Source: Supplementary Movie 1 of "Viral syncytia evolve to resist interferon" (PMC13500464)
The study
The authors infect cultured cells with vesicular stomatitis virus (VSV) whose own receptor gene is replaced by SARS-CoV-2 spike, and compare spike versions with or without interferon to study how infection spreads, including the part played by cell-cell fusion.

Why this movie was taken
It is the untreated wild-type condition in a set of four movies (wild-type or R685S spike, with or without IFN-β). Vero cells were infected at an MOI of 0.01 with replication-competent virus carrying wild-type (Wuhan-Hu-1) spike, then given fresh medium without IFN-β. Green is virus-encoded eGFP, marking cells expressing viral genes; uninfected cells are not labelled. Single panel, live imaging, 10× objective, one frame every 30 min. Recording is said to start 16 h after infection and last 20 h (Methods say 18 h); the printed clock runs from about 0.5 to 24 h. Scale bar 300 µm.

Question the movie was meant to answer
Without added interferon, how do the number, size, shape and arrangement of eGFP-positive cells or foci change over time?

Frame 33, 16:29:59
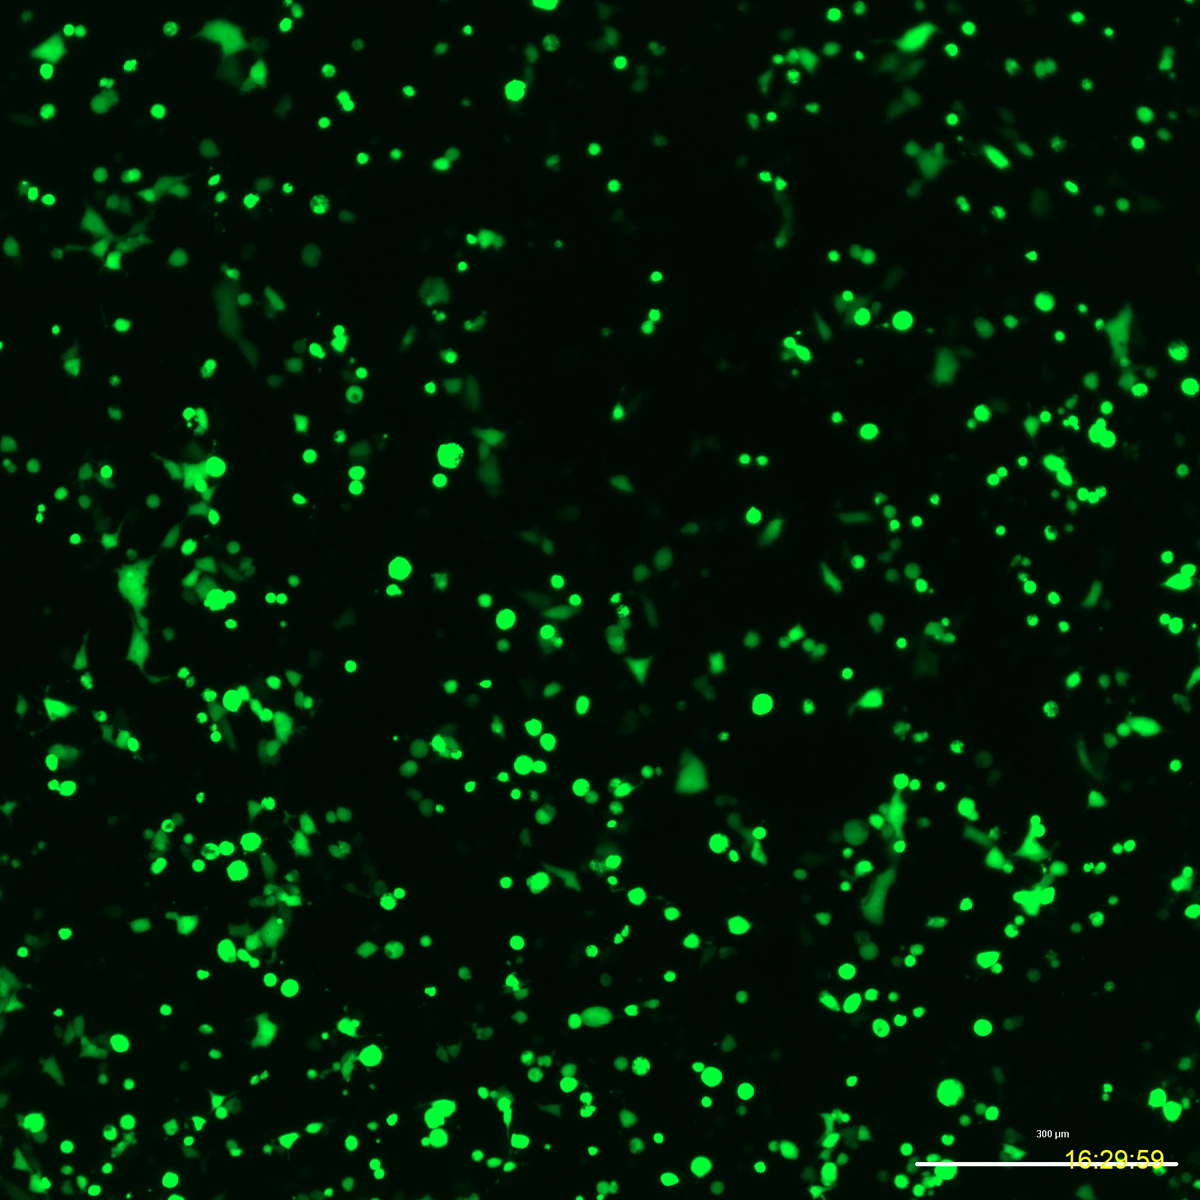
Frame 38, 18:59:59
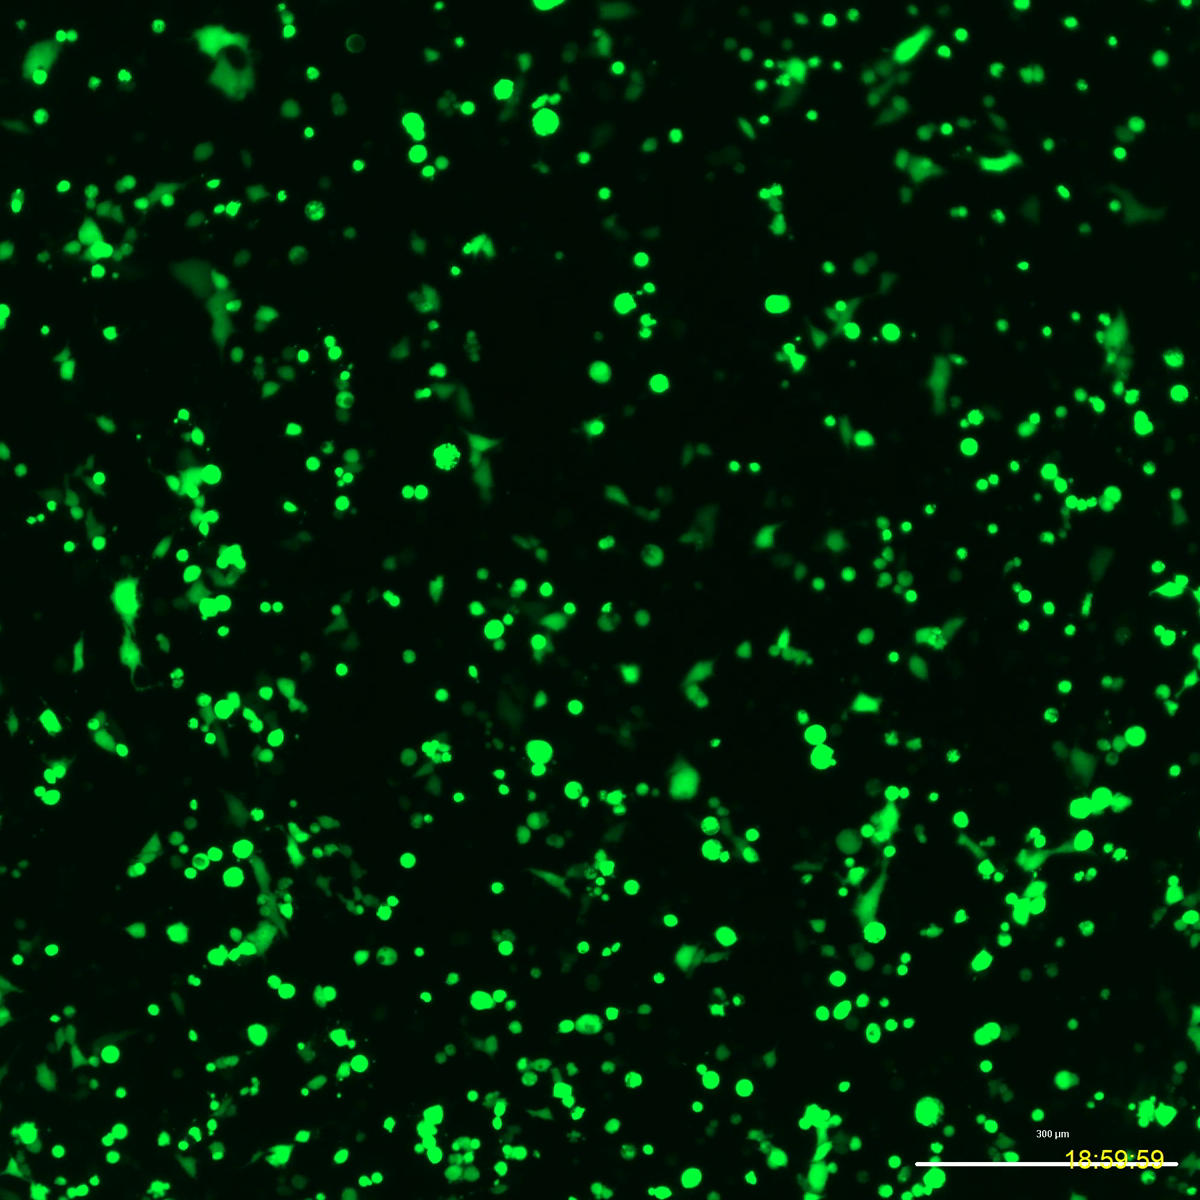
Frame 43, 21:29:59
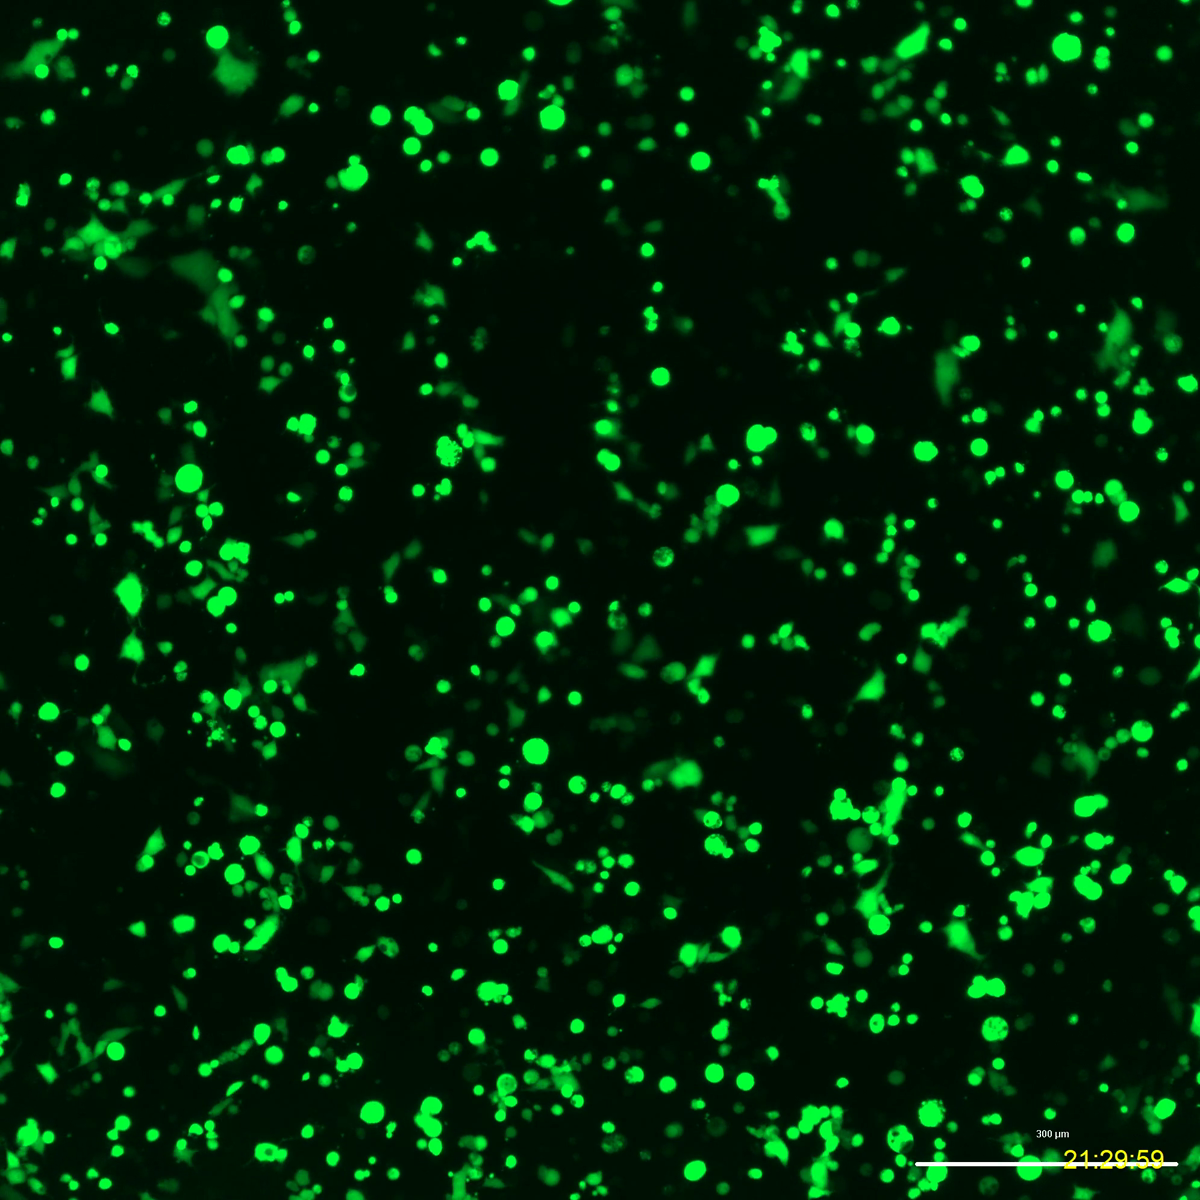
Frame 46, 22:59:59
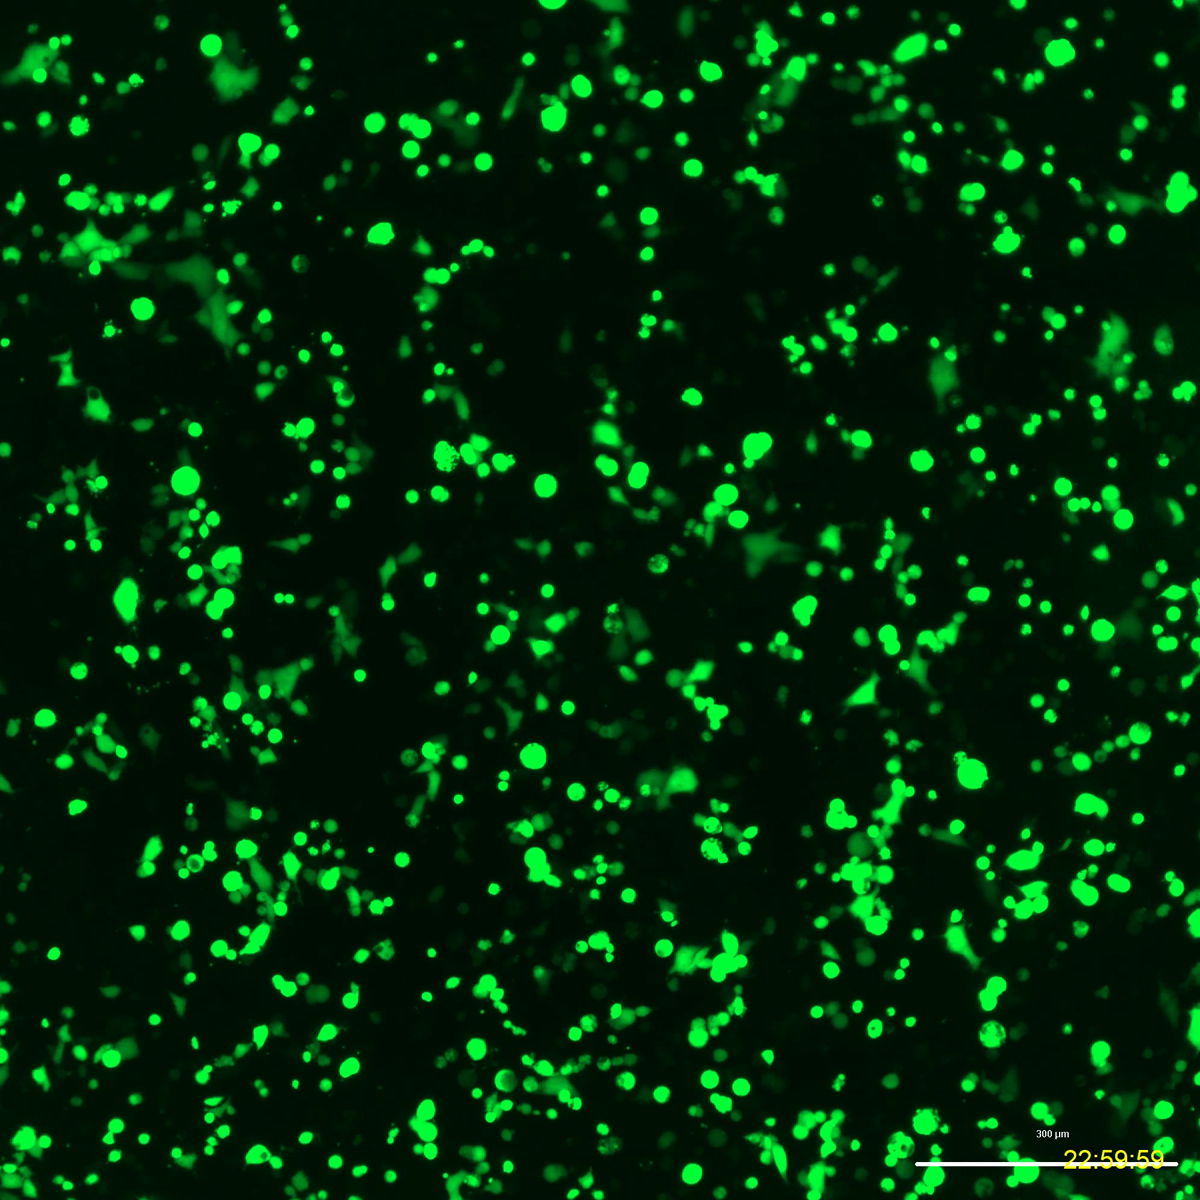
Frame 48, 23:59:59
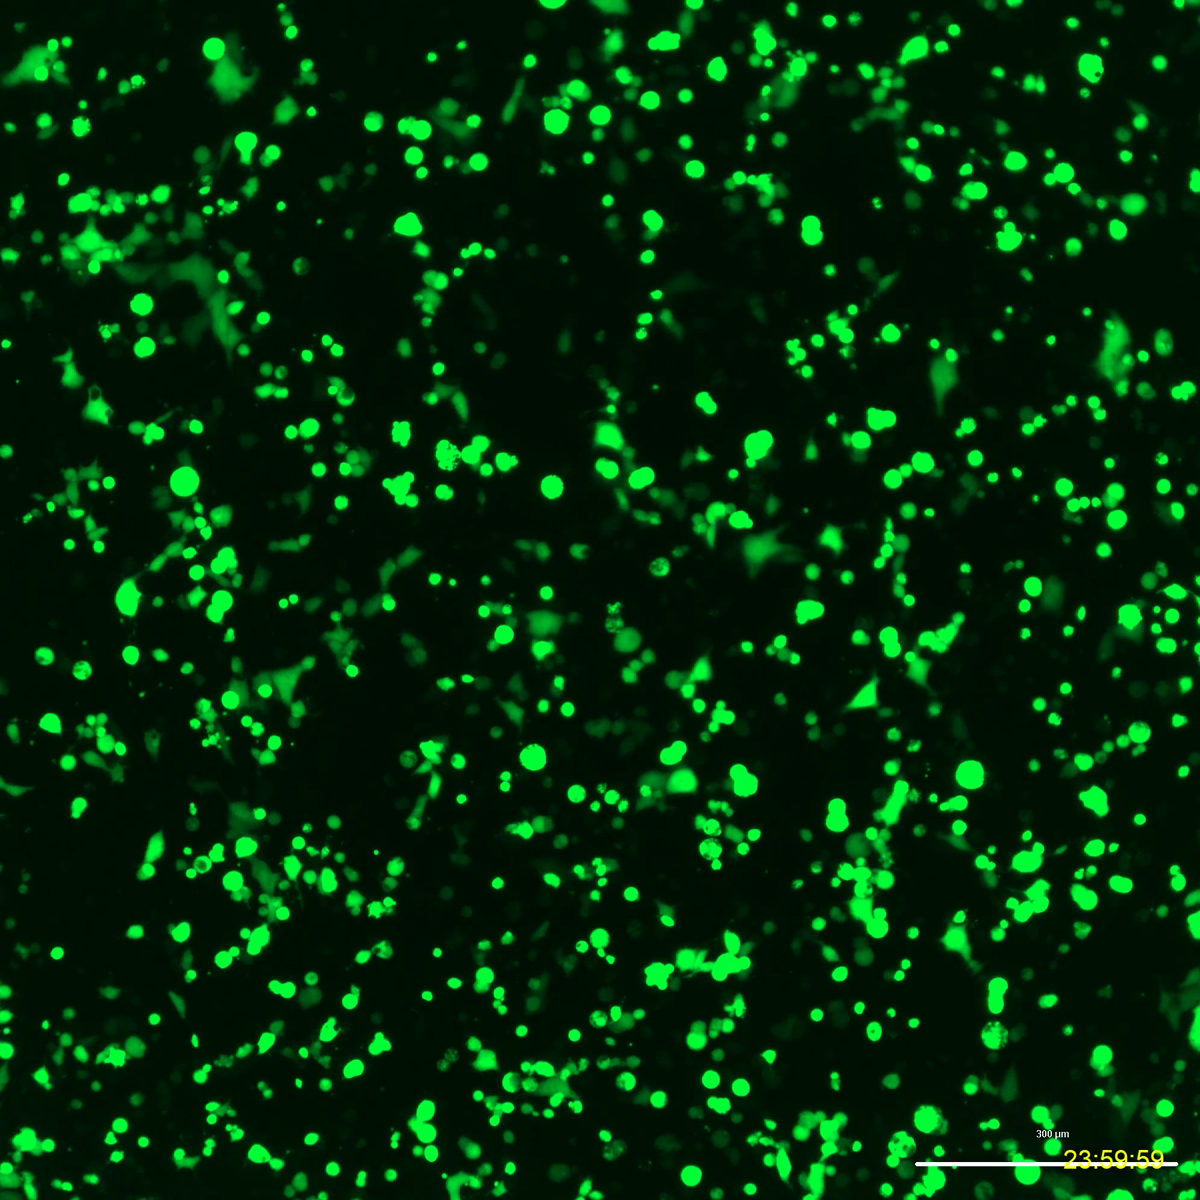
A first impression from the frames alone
A bright and a faint body merge to intermediate eGFP brightness with nearly conserved total. The notes record the two bodies side by side for at least an hour, then one body of intermediate brightness filling both places with almost unchanged total eGFP. This is the best mass-balance evidence for cytoplasmic mixing in the movie, because donor, recipient and product are all partly visible. It also suggests that a cell with little or early viral expression can still be a fusion partner. Flattening of the bright cell over its neighbour remains possible.

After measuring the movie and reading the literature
Bright and faint infected cells probably fuse
In the last half hour of the movie one compact bright infected cell and the faint body beside it become a single body of in-between brightness covering both places, most likely one case of the ordinary spike-driven cell fusion that the paper studies.

The observation holds; its cause is inferred from one event. The tests that would decide it (membrane marker, nuclei, faster frames, two colours, later frames) cannot be run on this file.

Just left of centre, a compact bright infected cell sits beside a broad faint body. Between frames 47 and 48 both give way to one smoothly lit body. Signal where the faint body lay rises from 29 to 102 above background, while the donor's place falls to 79. The product covers 1,021 pixels against 970 for the two footprints together, with total signal 6.5% higher. Neighbours barely change, so focus, drift and display scaling do not explain it.

The conserved total is weaker evidence than the first reader supposed. The donor was clipped, isolated objects vary as much or more between the same frames, and a cell that merely flattens also keeps its eGFP. The footprint match is better evidence but does not exclude spreading over an intact neighbour.

Does this kind of sudden dilution depend on fusogenic spike? A detector that finds this event gave 12 candidates in 6,632 bright-cell steps in wild type, 4 in 1,659 with interferon, 0 in 9,946 for R685S and 0 in 617 for R685S with interferon. Injected dilutions were recovered at 70-75% in the three movies tested. Against this, looser settings gave 4-12 in R685S versus 16-27 in wild type. Time-reversed candidates numbered 8, 7 and 8 in wild type, wild type with interferon and R685S; those displayed for R685S look mostly like rounding cells. There is one movie per condition. By eye only 1 of the 12 wild-type candidates, this one, clearly absorbs a visible faint partner, and 1 of 4 with interferon. An automated test for such partners missed the target event and is unusable. A possible second merger nearby could not be resolved.

I judge fusion with content mixing about 70% likely for this single event, with respreading over a neighbour and reshaping of one cell as live alternatives. That an early-infected cell served as partner is not established: the faint patch stayed level for about seven hours, where an early infection would be expected to brighten (inference).

The source already reports that wild-type virus forms syncytia, about 60% of infected area without interferon, and R685S few (Suppl. Figs 2 and 6). The nearest other work shows round spike-bearing cells transferring a soluble label and flattening after fusion. What remains is at most one unproven merger of two already green cells. I score it low.

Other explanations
1) Bright cell flattens or respreads over an intact faint neighbour (about 0.18): explains the conserved total and wider area; needs a shift of about 13 px (about 15 um) and a footprint coinciding with the neighbour's; strict forward events are absent in R685S (0 of 9,946) but appear with loose settings (4-12), so spreading can occur. Not excluded without a membrane marker. 2) The faint body is the bright cell's own thin skirt, or was already joined by a small pore, so only shape changed (about 0.1): favoured by the plateau of about 7 h, opposed by dips at some rows. 3) Focus, drift, display scaling or spliced frame (<0.02): neighbours unchanged. 4) Lysis with spill of eGFP (<0.02): the total stays in a bounded body.

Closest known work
Nearest: PMC10507024 (passages opened; preprint PMC10081376): round spike/mCherry cells fuse with ACE2-GFP cells and flatten into irregular shapes; mCherry enters the ACE2 cell through a small pore before full merger. Same: content transfer and flattening. Differs: transfected 293T, two colours, confocal, partner not infected. Left as new here: at most one possible infected-to-infected merger, unproven. PMC13500464 (source, opened): same virus, donors with uninfected recipients, population measures. PMC8104966 (passages opened): dozens of live spike/ACE2 fusion events, often within minutes of synapse formation; two-colour U2OS co-culture. PMC8610601 (passages opened): spike-mEmerald spreads cell to cell; R682S fusion-inactive; cardiomyocytes. PMC8820800 (passages opened): self-propagating spike-eGFP replicon, endpoint fluorescence. PMC8043463 (passages opened): co-culture hybrids. Five searches found no paper following an infected-to-infected merger by eGFP balance; that is a limited search.

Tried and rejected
Automated visible-partner test: 0 of 12 wt, 2 of 4 wt+IFN forward, 1 of 7 wt+IFN reversed, 0 of 8 reversed in wt and in R685S; it missed the target event itself (scored 0.42 coverage against a 0.6 cut-off because the donor's blur and a neighbour were excluded and other faint pixels joined), so it is uninformative either way. Second possible merger near x 630, y 640, frames 46-47: its two bodies could not be separated from an adjacent bright object; the joint component went from 1,713 px and 107,585 counts to 1,317 px and 118,006, i.e. it contracted, so it is not a second confirmation. Unbounded fit to the clipped donor failed; the bounded fit is rough. Mass balance rejected as a discriminating test. Time reversal is not a clean null because cells round up. No drift, focus or scaling artefact found.

